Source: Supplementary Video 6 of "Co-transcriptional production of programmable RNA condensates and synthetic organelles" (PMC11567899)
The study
The authors design single-stranded RNAs that fold during transcription into four-armed "nanostars" with a kissing loop (a short self-complementary sequence) at each arm end. The loops of designs A, B and C are mutually orthogonal. The study is cell-free: T7 RNA polymerase transcribes the RNAs from DNA templates.

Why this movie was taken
To follow each design alone inside "synthetic cells", water-in-oil droplets holding the transcription mix, template and dyes. Top row: A, B, C. Bottom row: controls A-bar and B-bar, with scrambled kissing loops; bottom right is empty. Red: malachite green bound to its aptamer (A, A-bar). Cyan: DFHBI bound to the Broccoli aptamer (B, B-bar). C carries both aptamers, so both signals together appear white. Contrast-enhanced epifluorescence at 30 °C, every 15 min for 10 h, then every 30 min to about 48 h. The clock counts from the start of imaging, 1–2 h after mixing. Scale bars 50 µm.

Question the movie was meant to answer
How is the fluorescence of each RNA distributed within the droplets over time, and does this depend on the design and its kissing loops?

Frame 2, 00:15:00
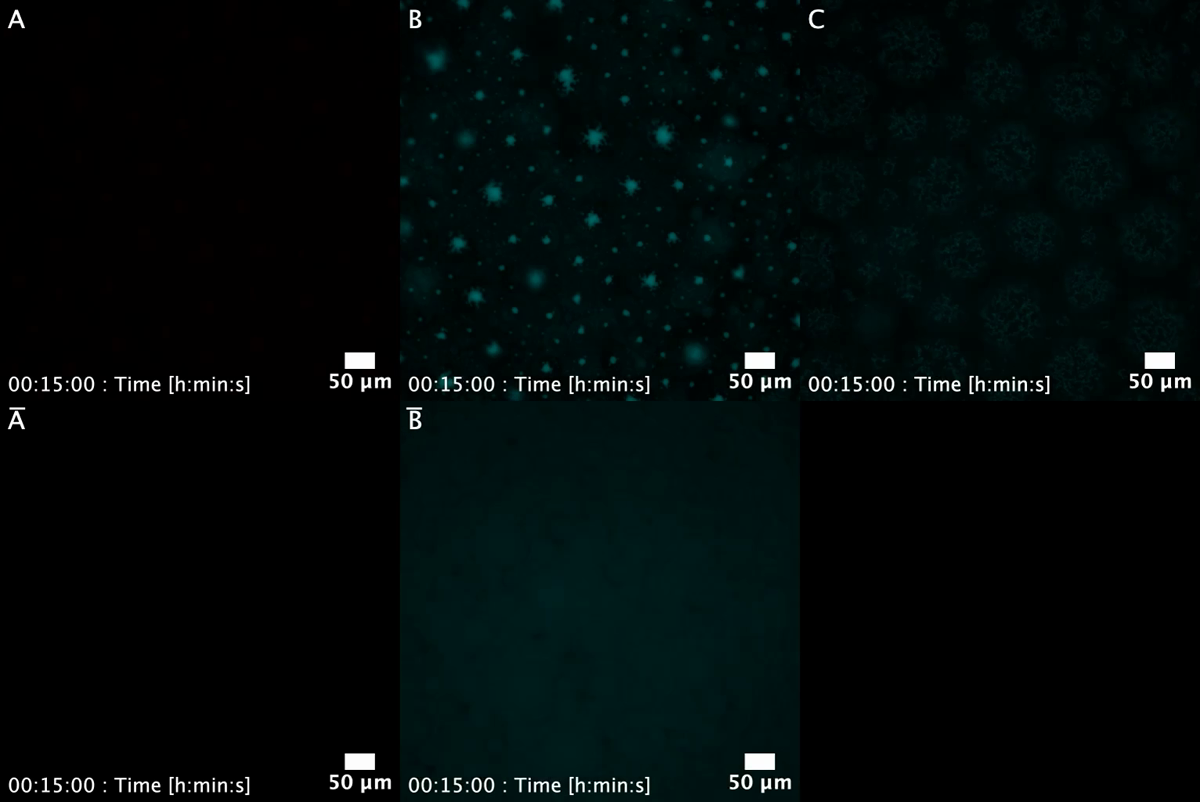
Each droplet is a sealed, cell-sized transcription reactor. T7 RNA polymerase reads the DNA template, and each transcript folds as it is made into a four-armed nanostar. Because each kissing loop is self-complementary, nanostars of one design can pair arm to arm, and four arms per molecule are enough to build a network that could separate from the surrounding solution as a condensate. The aptamers make RNA visible by lighting up their bound dyes, and the scrambled-loop controls test whether assembly needs loop pairing rather than RNA accumulation alone.

Transcription began 1–2 h before imaging, so assembly is already under way. At the first time point B RNA forms open, branched clusters in the larger droplets; within 15 min these gain dense centres and become spiky bodies, well separated and probably about one per droplet. Small B clusters therefore seem to stick together first and then pull in. C RNA instead forms many fine, branched specks throughout each droplet, an earlier or slower-coarsening state, so far visible only through Broccoli. A is barely detectable, as faint patches, and A-bar is dark, so malachite green reports too little RNA to judge assembly there. B-bar gives only a diffuse haze: RNA is probably present but unassembled, though dye background could contribute. Because contrast is enhanced, brightness is not a reliable measure of RNA yield between designs.

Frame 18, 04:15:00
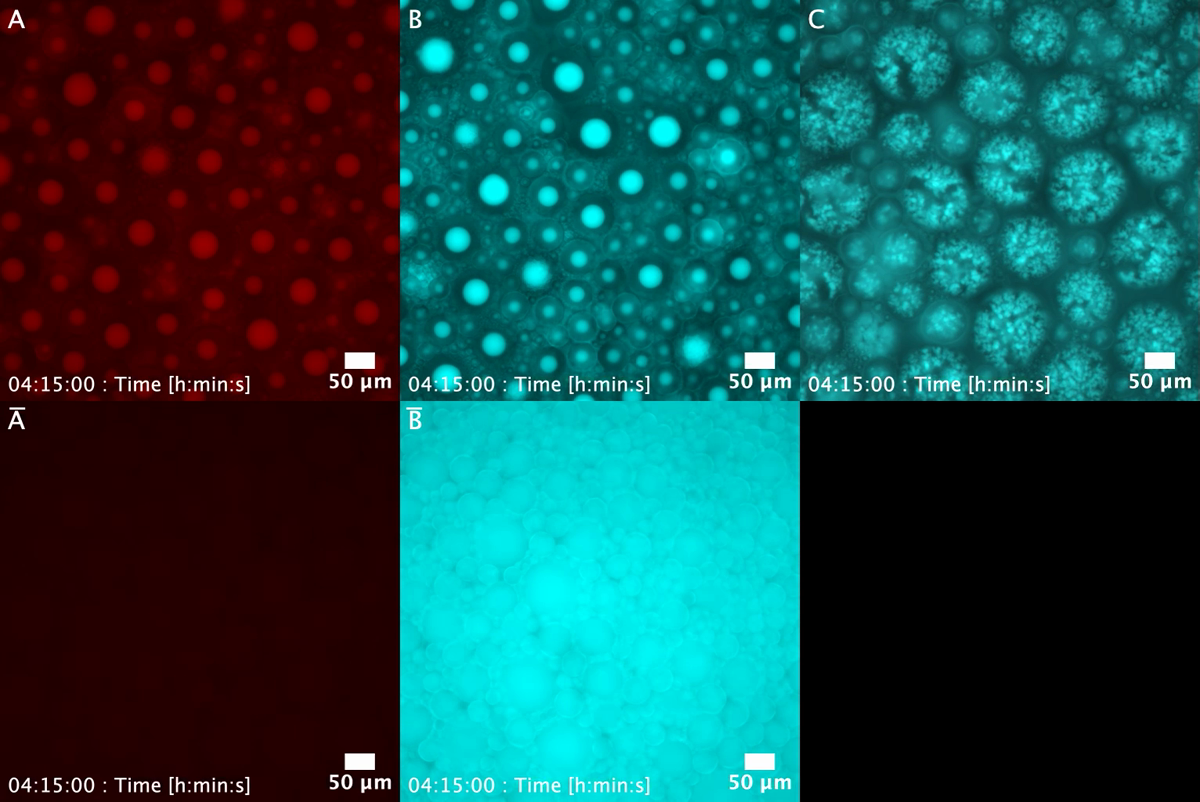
Transcription keeps feeding the droplets, and kissing-loop design decides what the RNA becomes. B's clusters round from the centre outward: small ones are smooth within about an hour, while the largest carry spikes until roughly 02:00. They then enlarge in place, with typical diameter rising from about 11 to 21 µm without an obvious drop in number. This suggests a liquid-like network whose loop pairs break and re-form, letting surface tension round it, with growth mainly by adding new nanostars. Faint droplet outlines around many spheres support one main condensate per droplet. A's condensates become visible as near-round bodies by about 00:45 and reach about 28 µm. Touching A bodies already fuse and round within about 45 min between 01:30 and 03:00, so A also flows.

C's specks brighten, and their strands roughly double in width to form a branched network filling each droplet, with dark clefts opening in several. C therefore coarsens but does not round over four hours, perhaps because its loops bind longer. Malachite green is faint in C but already follows the network.

B-bar's Broccoli signal rises strongly and is nearly level by 04:15, yet it fills droplets evenly, so abundant RNA alone does not condense; this strengthens the case for loop pairing. A-bar is diffuse but too dim to be as convincing.

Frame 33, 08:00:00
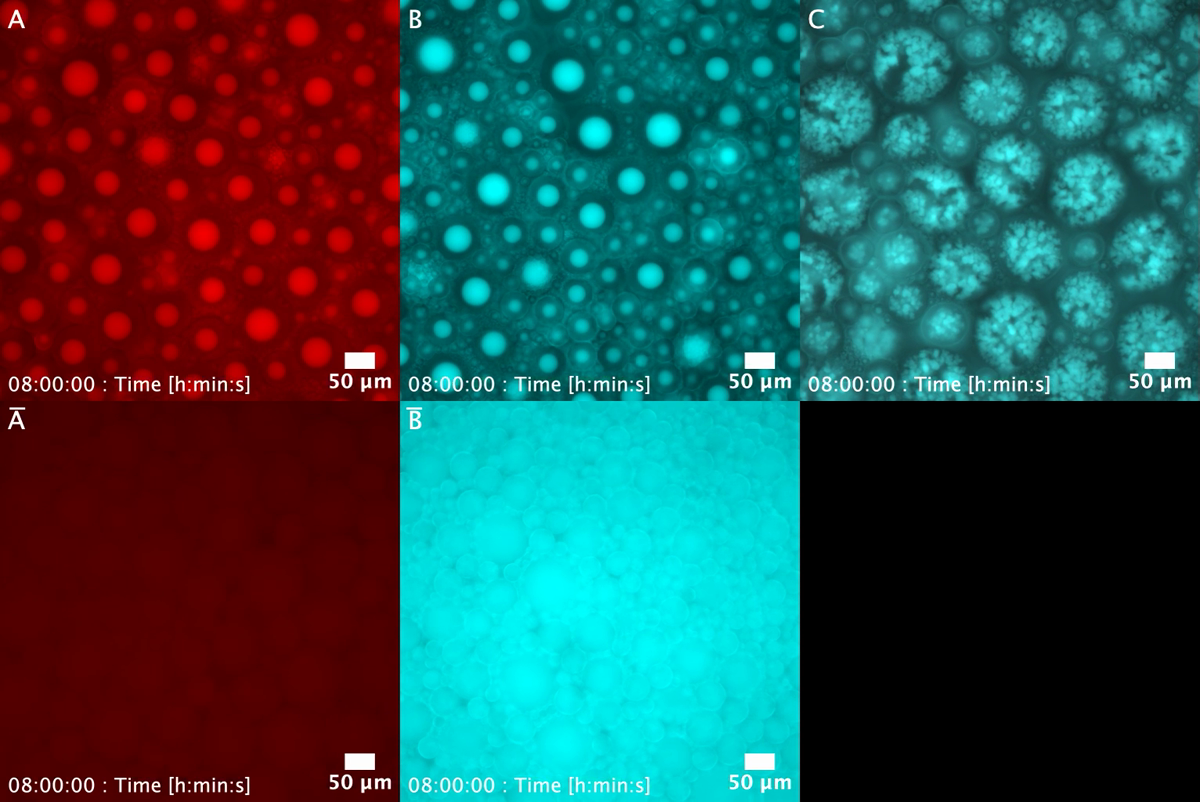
The A condensates go on behaving as liquids. In at least two droplets, neighbouring bodies touch, pass through a teardrop or elongated shape and round into one sphere within about an hour to an hour and a half, so their loop pairs must rearrange at 30 °C. A's malachite green signal rises about 1.7-fold while most spheres widen by less than a tenth. It rises more than twofold and evenly in A-bar, and about twofold on C's network, which begins to look grey.

Broccoli behaves differently. B-bar's signal levels off by about 06:00 and B's spheres hardly change in size or number, so transcription has probably slowed. On C, whose transcript carries both aptamers, Broccoli signal rises only a few per cent while malachite green doubles. Slow dye delivery or binding therefore explains the malachite green rise better than continuing RNA synthesis, unless DFHBI is running out. B-bar stays diffuse.

C's network thickens into coarser clumps and some clefts widen while it still covers about the same area of each droplet. Strands stick and merge locally, so some loop pairs turn over, but too slowly for a whole network to round in these hours.

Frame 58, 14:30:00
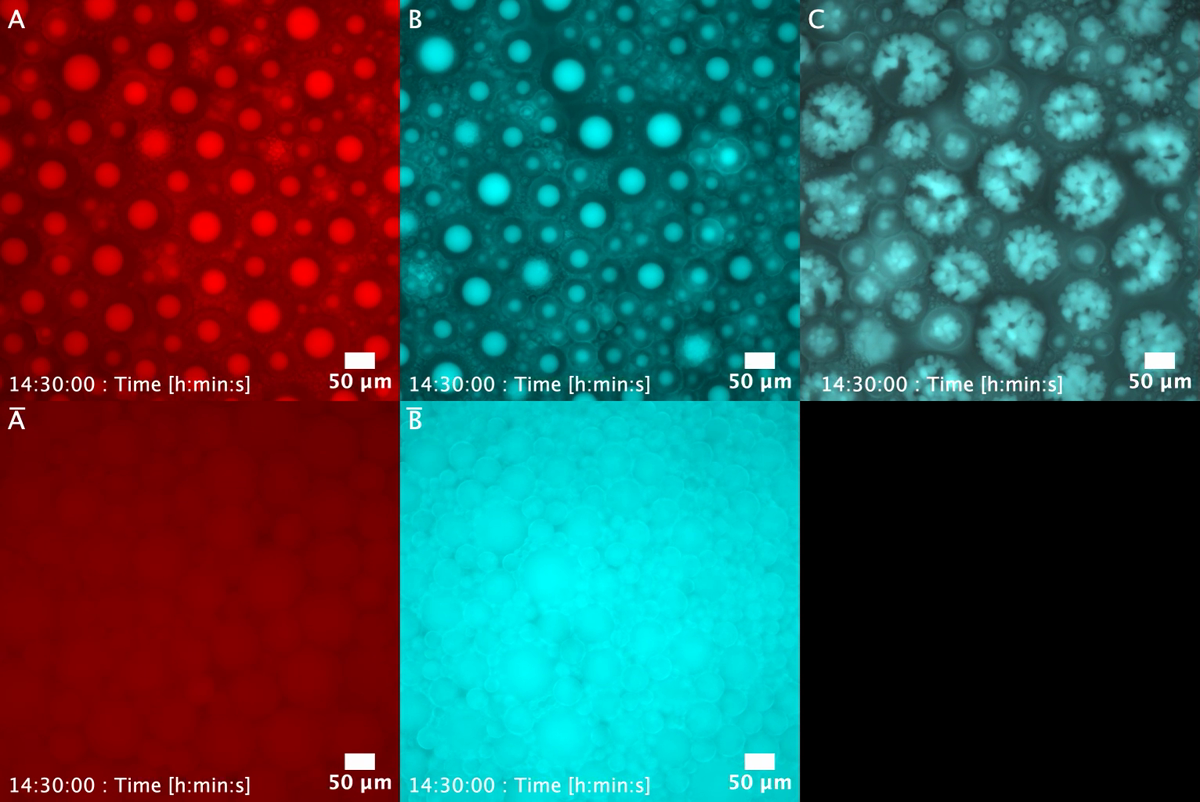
C's network is contracting and beginning to round while A and B have settled. Its fine branches merge into thicker, blunter lobes, and clefts deepen into open notches in several droplets. Many internal gaps close, and the area the RNA covers falls by about 5%. Some medium-sized bodies already have clearly smoother outlines. Loop pairs therefore turn over enough for surface tension to reshape C over short distances, though not whole large networks. C's shift toward white shows malachite green rising on the same network by more than half while Broccoli there stays nearly level, so late dye binding is likelier than new RNA.

A and B spheres keep nearly the same size, number and relative position, as expected if little RNA is being added and most droplets already hold one main condensate. A's malachite green signal rises by about a tenth, mainly early in the interval, then nearly levels off. Brightening without matching growth again favours late dye binding or aptamer maturation, though denser packing is possible.

A-bar keeps brightening, and evenly filled droplets become discernible without condensates. This makes it a more convincing control than before: scrambling A's loops also prevents visible assembly. B-bar remains diffuse.

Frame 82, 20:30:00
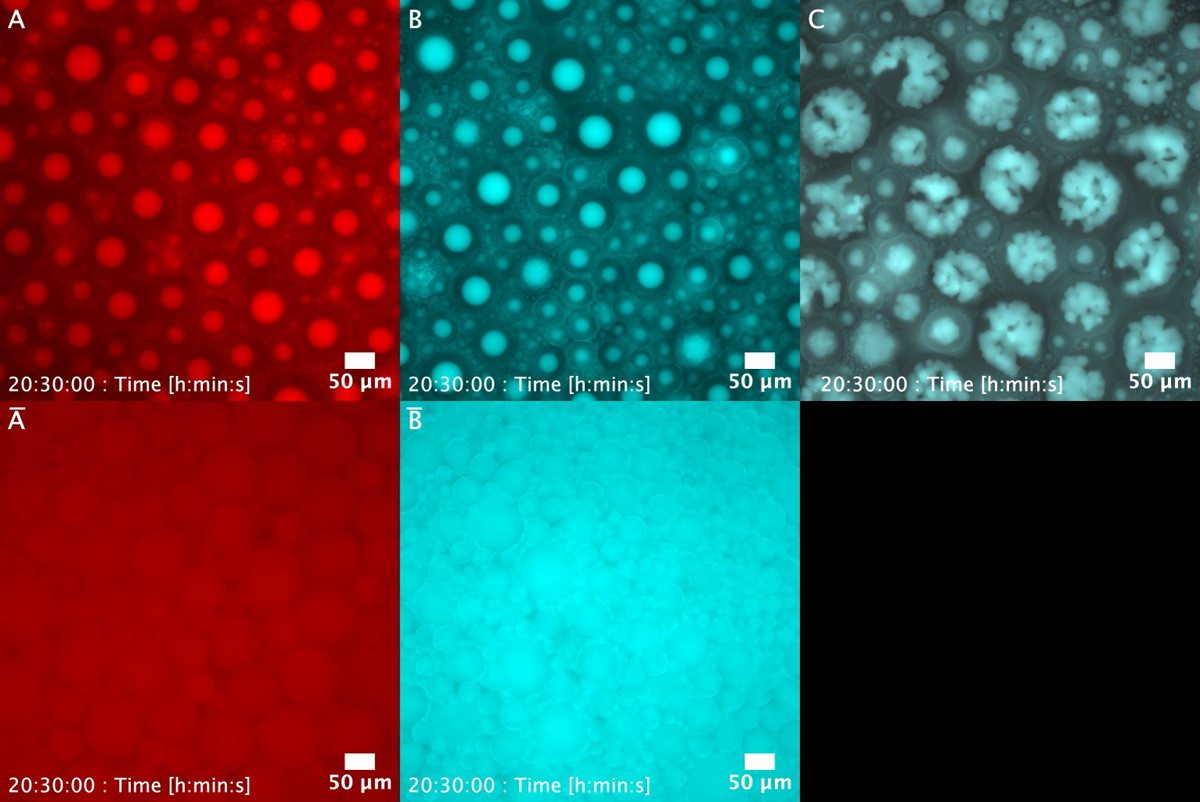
C's network keeps relaxing like a very viscous liquid: its lobes become smoother and thicker, fine side branches disappear, and many jagged gaps become smaller, rounder pores, while the large notches persist. The bodies also draw in, covering about 6% less area, so loop pairs must still break and re-form while surface tension compacts C. It works over short distances but has not yet reshaped whole networks. In viscous liquids small features relax first, which fits the compact, rounder bodies in C's smaller droplets, though defocus may smooth some of them.

A and B spheres keep their size and number, consistent with condensates that have already rounded and are gaining little RNA. A's malachite green signal peaks around 16:30–18:00 and then starts to fall, first toward one side of the field; unchanged sphere size argues against RNA leaving the condensates.

A-bar's malachite green signal rises steadily and evenly, making its packed droplets clearer, still without condensates. Residual transcription is possible, but slow dye binding is likelier because Broccoli no longer rises in the DFHBI samples. Either way, the evidence that A needs its loops to condense grows stronger. B-bar remains diffuse.

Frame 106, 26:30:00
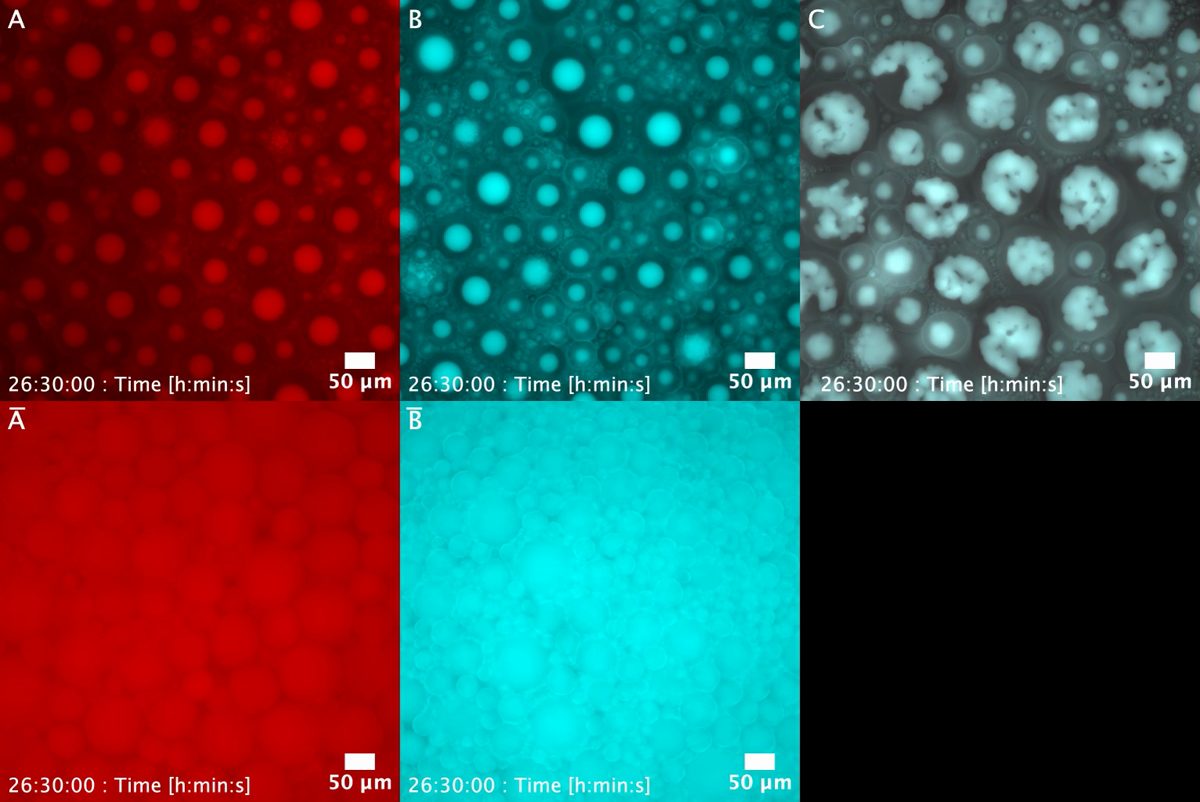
C's network keeps relaxing as a very viscous liquid. Neighbouring lobes merge into more continuous bodies, small internal pores shrink or close, and margins become smoother, while the deep notches persist. The bodies draw in further, covering about 5% less area, so they compact as well as smooth. Loop pairs therefore still turn over after a day, and surface tension is erasing short-range features first. C's further shift toward white shows malachite green still gaining relative to Broccoli.

A's condensates lose about a quarter of their malachite green signal, somewhat more toward one side of the field, yet keep their size and round shape. The solution and haze around them dim in the same proportion, so RNA is not moving out of the condensates. Uneven illumination of this field or a shared loss of dye fits better than dissolution. A-bar and C gain malachite green over the same hours, so the cause is particular to the A sample or its position, and malachite green is a poor measure of RNA amount.

A-bar is still without condensates. B's spheres are essentially unchanged, as expected once rounded and no longer fed, and B-bar remains uncondensed.

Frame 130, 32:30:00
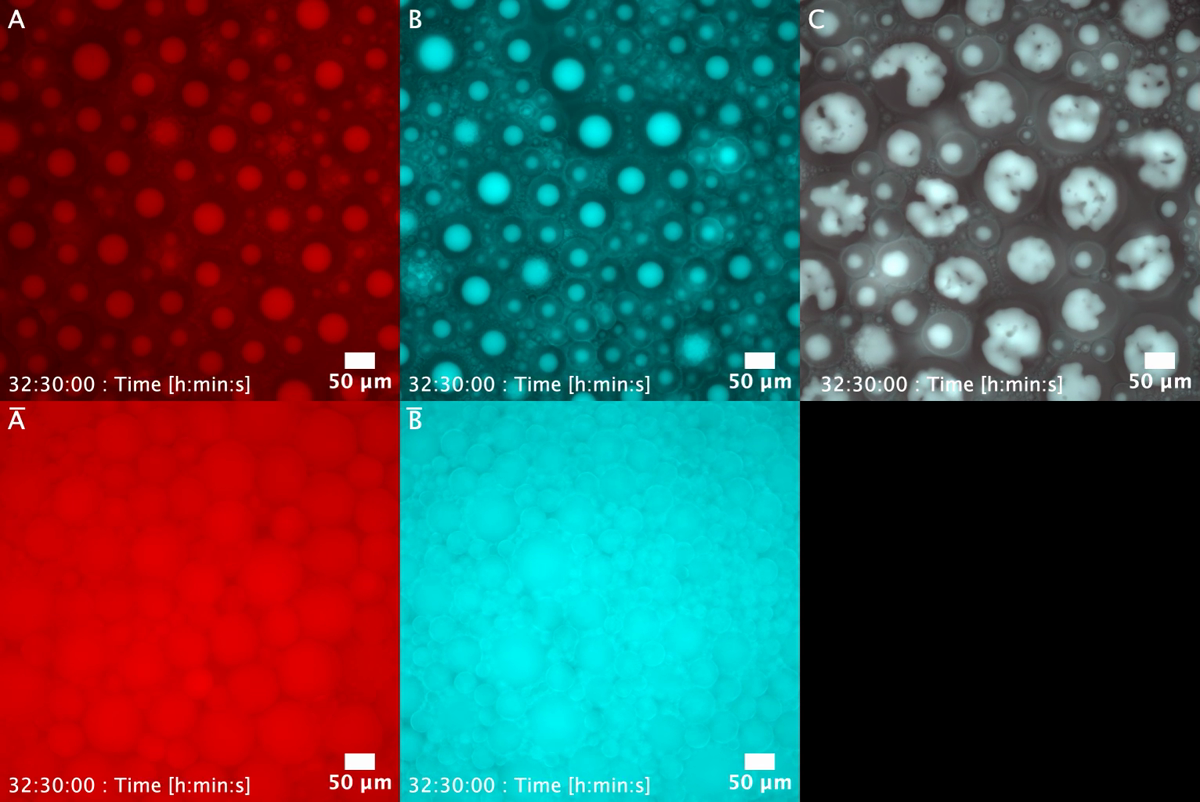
C's network keeps relaxing as a very viscous liquid, and rounding now reaches whole bodies rather than only their edges. Several internal pores shrink or close. One medium-sized condensate that was lumpy and perforated becomes a nearly smooth disc, while larger neighbours keep deep notches and some pores. C's loop pairs must therefore still break and re-form after more than 30 hours. The size dependence fits slow viscous flow, in which larger features take longer to relax, better than a permanently set gel.

A's spheres stay round and keep their sizes and relative arrangement. Their earlier side-to-side difference in malachite green signal weakens, which favours uneven illumination or focus over regional RNA loss.

A-bar brightens steadily without condensates, so more dye-bound RNA is probably forming, by slow dye binding or residual synthesis, yet it still does not assemble. B's spheres are unchanged. B-bar stays diffuse and perhaps dims slightly, possibly through bleaching of DFHBI.

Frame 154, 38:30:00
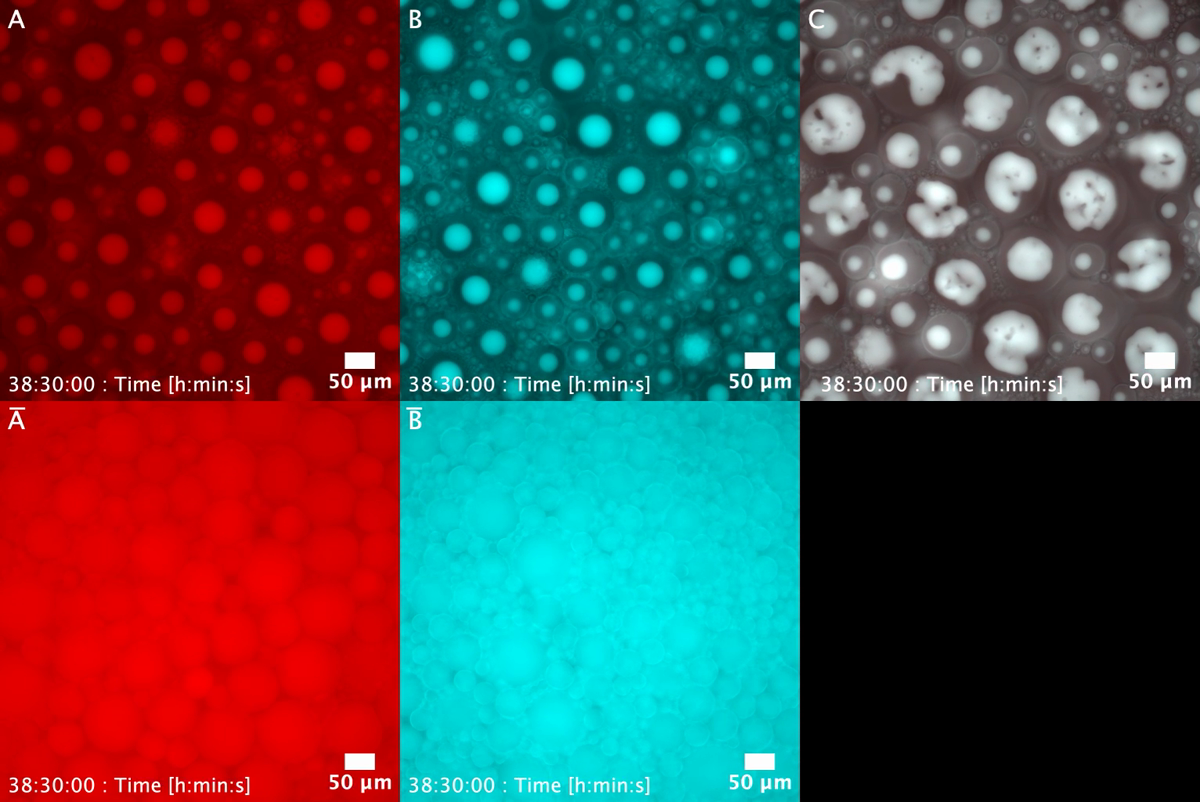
C's network is still flowing, but the change is now gradual: several bodies smooth their margins and lose some small internal pores, one large inner notch narrows, and the area covered falls by about another 5%. The crescent-shaped and deeply notched condensates become slightly more compact but keep their overall form. Loop pairs are therefore probably still exchanging late in the second day. With the smallest features largely erased, the remaining large notches have weaker curvature to drive flow and more RNA to move, so slow relaxation is expected. Gradual stiffening of the network could also contribute, and the images cannot separate the two. C's further shift from cyan-tinged to neutral white shows malachite green gaining by about 15% on bodies whose Broccoli signal hardly changes.

A's spheres keep their size and number, and their malachite green signal has begun to recover, by roughly an eighth. The surroundings brighten too, though less. Recovery without growth argues against permanent dye loss or RNA breakdown as the cause of the earlier dimming. B's spheres are unchanged.

A-bar brightens slightly more and B-bar stays diffuse. Neither forms condensates, so the lack of assembly without matching loops is not simply a delay over this period.

